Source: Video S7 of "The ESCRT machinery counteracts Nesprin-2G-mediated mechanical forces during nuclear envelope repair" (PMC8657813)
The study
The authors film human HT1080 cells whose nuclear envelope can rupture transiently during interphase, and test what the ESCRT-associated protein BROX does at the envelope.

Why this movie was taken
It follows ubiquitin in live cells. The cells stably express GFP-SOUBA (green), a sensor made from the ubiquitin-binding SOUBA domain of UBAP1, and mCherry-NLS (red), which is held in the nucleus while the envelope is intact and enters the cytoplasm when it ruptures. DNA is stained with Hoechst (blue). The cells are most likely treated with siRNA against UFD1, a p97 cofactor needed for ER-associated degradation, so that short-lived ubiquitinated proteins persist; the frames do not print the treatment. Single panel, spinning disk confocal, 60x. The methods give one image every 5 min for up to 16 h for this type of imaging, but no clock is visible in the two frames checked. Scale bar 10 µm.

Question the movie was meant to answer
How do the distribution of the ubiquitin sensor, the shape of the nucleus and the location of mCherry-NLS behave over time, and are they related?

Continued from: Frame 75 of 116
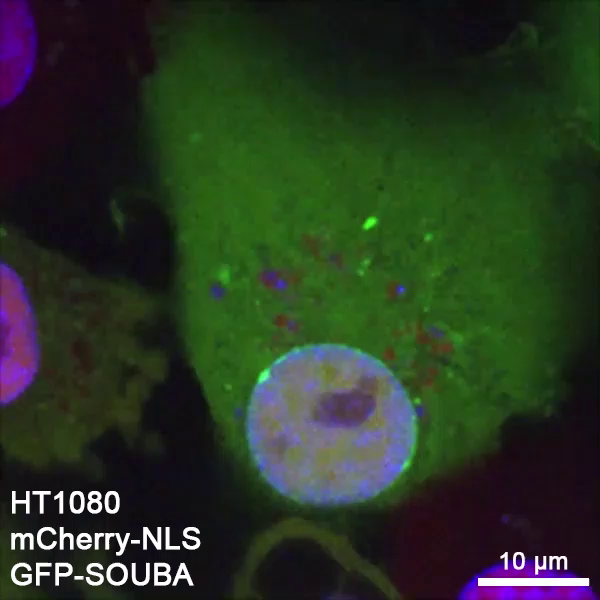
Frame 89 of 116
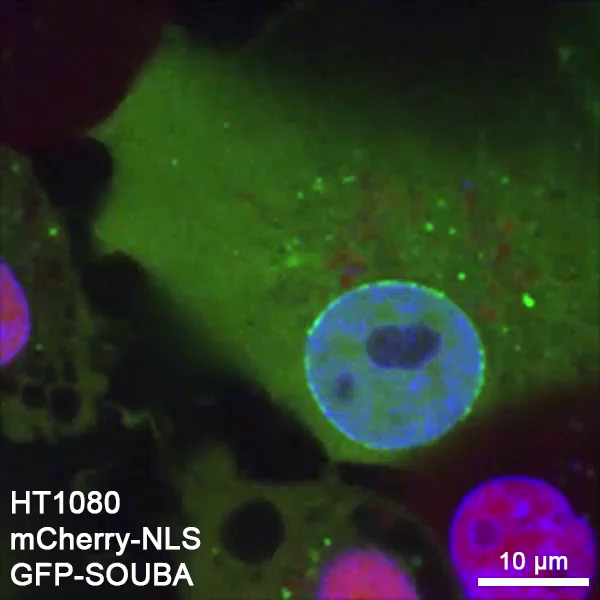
The central cell's nuclear barrier appears to have failed, ending the long period in which ubiquitin gathered without a visible leak. About a third of its excess nuclear mCherry-NLS goes between frames 75 and 76 and three-quarters by frame 80; it levels off near the cytoplasmic value by frame 83, a half-time of about 12 min if frames are 5 min apart, and does not recover by frame 89. Cytoplasmic mCherry relative to GFP rises by roughly a tenth in step, so the protein is escaping rather than being destroyed, although this ratio had been creeping up before. Neighbouring nuclei keep theirs and the nucleoli stay sharp, arguing against bleaching or a focus change.

In a control cell of this study, rupture empties the nucleus within one frame and it refills over the next few. The slower loss here, without refilling, suggests a small opening that never seals, or failing import with leakage through pores.

The nucleus stays smooth, forms no bleb and hardly changes in diameter (15–16 µm), so barrier loss does not deflate it at once. SOUBA foci persist as a finely beaded rim, so last interval's thinning was not clearance. Ubiquitin accumulation thus preceded the loss, but this does not prove it caused it.

The nucleus moves about 8 µm from the lower margin before nearly stalling, supporting repolarisation.

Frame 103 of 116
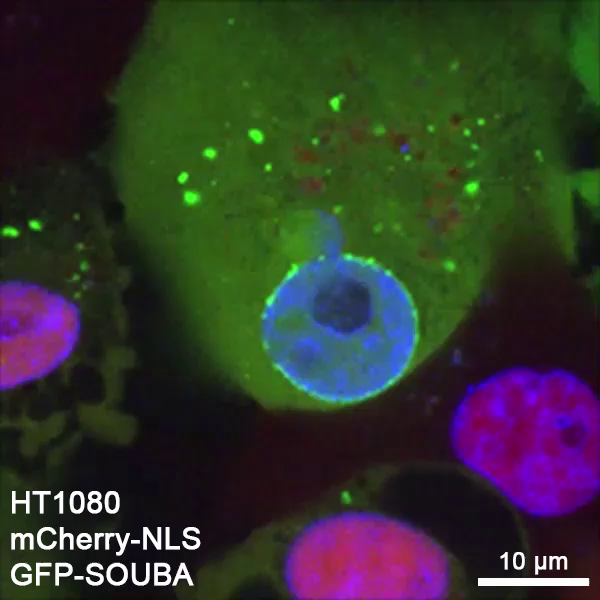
The central nucleus herniates chromatin through a local gap in its envelope, well after it lost mCherry-NLS. At frame 99 a stretch of rim about 4 µm long, on the side facing the lysosome-like vesicles, loses its SOUBA beads; at frame 100 a small Hoechst-positive bump emerges there. By frame 103 it extends about 4 µm from a narrow neck, beside a chromatin-poor, SOUBA-containing lobe. No beaded rim surrounds it, so its membrane probably lacks normal envelope structure, perhaps over a lamina gap. This strengthens rupture over slow pore leakage, though the visible hernia cannot date the first break.

As the gap opens, the remaining foci stand out over most of the rim, partly because nucleoplasmic SOUBA falls slightly. The foci, nucleoli and hernia turn together by about 35–45° in three frames, so the weak point belongs to the nucleus.

The nucleus narrows from about 15.7 to 14 µm and its Hoechst brightens. This begins near frame 90, over an hour after mCherry-NLS started to leave, so prompt osmotic collapse does not explain it; later deflation, contraction or changed height could. mCherry-NLS does not return, while neighbouring nuclei keep theirs. The cell also withdraws its left flank, so contraction may help expel chromatin. Cytoplasmic SOUBA puncta become larger and brighter, suggesting ubiquitin-rich bodies are growing or merging.

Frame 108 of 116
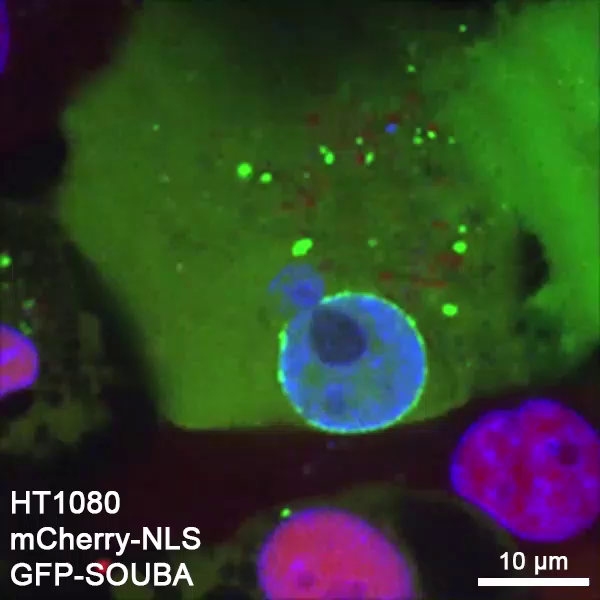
The central nucleus inflates its chromatin hernia, which then seems to collapse. The rounded bleb grows from about 4 to 6 µm between frames 104 and 107, while its Hoechst signal becomes paler and diffuse SOUBA fills it. By frame 108 it is a smaller, denser and irregular clump with less SOUBA. The inflation suggests that a membrane enclosed the bleb, swelling as chromatin and fluid entered. The collapse within one frame suggests this membrane burst, although tilt or refocusing remains possible. mCherry-NLS was already lost, so it cannot report a new leak.

SOUBA foci still line the main rim but do not bead the bleb, supporting a membrane lacking normal envelope structure. The neck and nucleoli turn together by about 25–30°, so the weak point is fixed in the nucleus. The large nucleolus ends tapered toward the neck, perhaps drawn by outgoing chromatin, and the main nucleus narrows slightly to about 13 µm. mCherry-NLS does not return, so import and barrier function have not recovered.

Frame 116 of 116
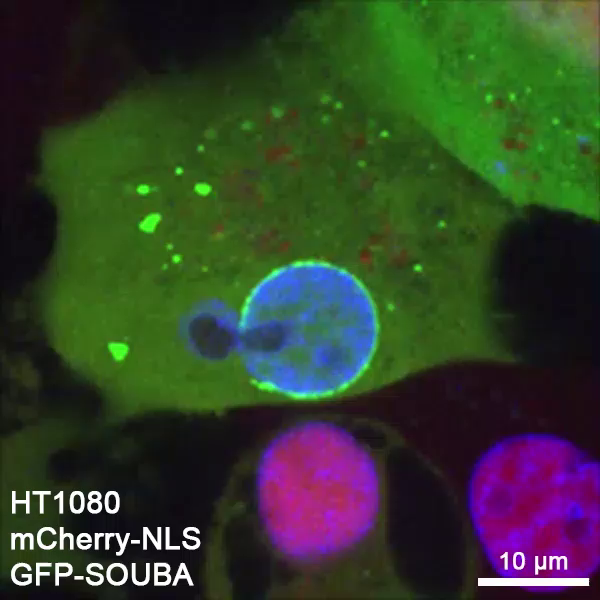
The central nucleus squeezes its large nucleolus out through the tear, turning the hernia from chromatin alone into a nucleolus wrapped in chromatin. By frame 109 a nucleolar piece lies in the rounded bleb; it grows to about 4 µm as the part inside loses half its area, leaving a dumbbell pinched at the neck. Nucleoli behave as liquid-like condensates in other work [PMC6879204], so pressure or chromatin flow probably drives this.

The bleb also re-inflates with diffuse SOUBA, reaching 6–7 µm and holding more than the cytoplasm until frame 115, then loses it and shrinks by frame 116. This second cycle supports a fragile membrane that bursts and partly reseals, though refocusing could contribute. Neck, small nucleolus and a coarse SOUBA patch rotate together by roughly 55–60°, and the rim between neck and patch is nearly SOUBA-free, perhaps an envelope gap. The rest of the rim stays strongly beaded.

The main nucleus narrows to about 13 µm. mCherry-NLS never returns, while neighbours keep theirs. A strongly SOUBA-expressing cell arriving at the upper right keeps its mCherry-NLS and shows no beaded rim in the part seen. Ubiquitin accumulation thus preceded barrier loss and herniation, but causation remains untested here.

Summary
The nuclear envelope, braced by the lamina, confines chromatin, while pore import keeps mCherry-NLS inside. Times run from the first image, frame 7, at an assumed 5 min per frame.

The central nucleus began sealed, with GFP-SOUBA diffuse and in cytoplasmic puncta. A small neighbour carried SOUBA foci on its envelope by about frame 14 (0.6 h), brighter by frame 24 (1.4 h). The central rim showed specks by frame 29 (1.8 h), distinct foci by 36 (2.4 h) and dense beading by 66 (4.9 h). Both envelopes withstood migration and mutual denting without visible leakage. The central nucleus lost about three-quarters of its excess mCherry-NLS between frames 75 and 80 (5.7–6.1 h), with a half-time near 12 min, and never regained it, so barrier or import function failed and was not restored. SOUBA vanished from a stretch of rim at frame 99 and chromatin herniated there from frame 100 (7.8 h). The hernia inflated and collapsed twice and received nucleolar material from frame 109 (8.5 h).

Ubiquitinated protein probably accumulated because degradation was impaired. Lasting leakage and herniation suggest repair failed, but why is unknown.

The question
The movie answers this partly. In the central cell the order is clear: ubiquitin sensor collects on the envelope (frames 29–66), mCherry-NLS leaves the nucleus (from 75 to about 83), then the nucleus herniates (100–116). The foci turn with the nucleoli repeatedly, by over 120° in the last 16 frames, so they are attached to the envelope. Accumulation therefore does not require visible prior rupture, and the ubiquitin-rich small neighbour kept its mCherry-NLS while in view. Two other neighbours, one with similar and one with stronger SOUBA expression, showed no beaded rim in the parts seen and kept mCherry-NLS, so the foci are not simply a product of expressing the sensor. Neighbours weak in SOUBA could hide ubiquitin. Cytoplasmic mCherry rose by about a tenth relative to GFP as the nucleus emptied, which supports escape. With one failing cell, no printed treatment and no untreated SOUBA control, the movie shows sequence, not causation. Ubiquitin at the envelope has other known sources: in torsin-deficient cells it collects in envelope blebs [PMC9100061].

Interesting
1. The large nucleolus passes through the hernia neck (frames 109–116). It may flow as a viscous condensate, driven by pressure or outgoing chromatin. I am fairly sure of the extrusion, unsure of the force. Tagged nucleolar proteins, lamin imaging and myosin inhibition would test it.

2. The bleb fills with diffuse SOUBA, above the cytoplasmic level, and loses it twice (frames 104–108 and 109–116). A fragile membrane may burst and partly reseal; confidence is moderate because refocusing could mimic this. Fast z-stacks with an ER-membrane marker, cGAS and tagged BROX or CHMP4B could distinguish these.

3. The central nucleus narrows from about 20 to 17 µm by frame 51 and to 15 µm by frame 68, all before leakage. It hardly changes while mCherry-NLS leaves, then narrows to about 13 µm from frame 90 onward. Loss of the barrier alone therefore did not deflate it at once. The early phase may be rounding under lower spreading tension; the late one may be slow deflation or contraction. The narrowing is clear; a volume change is not. Volume measurements, with laser rupture and osmotic tests in cells with and without UFD1, would separate shape from deflation.

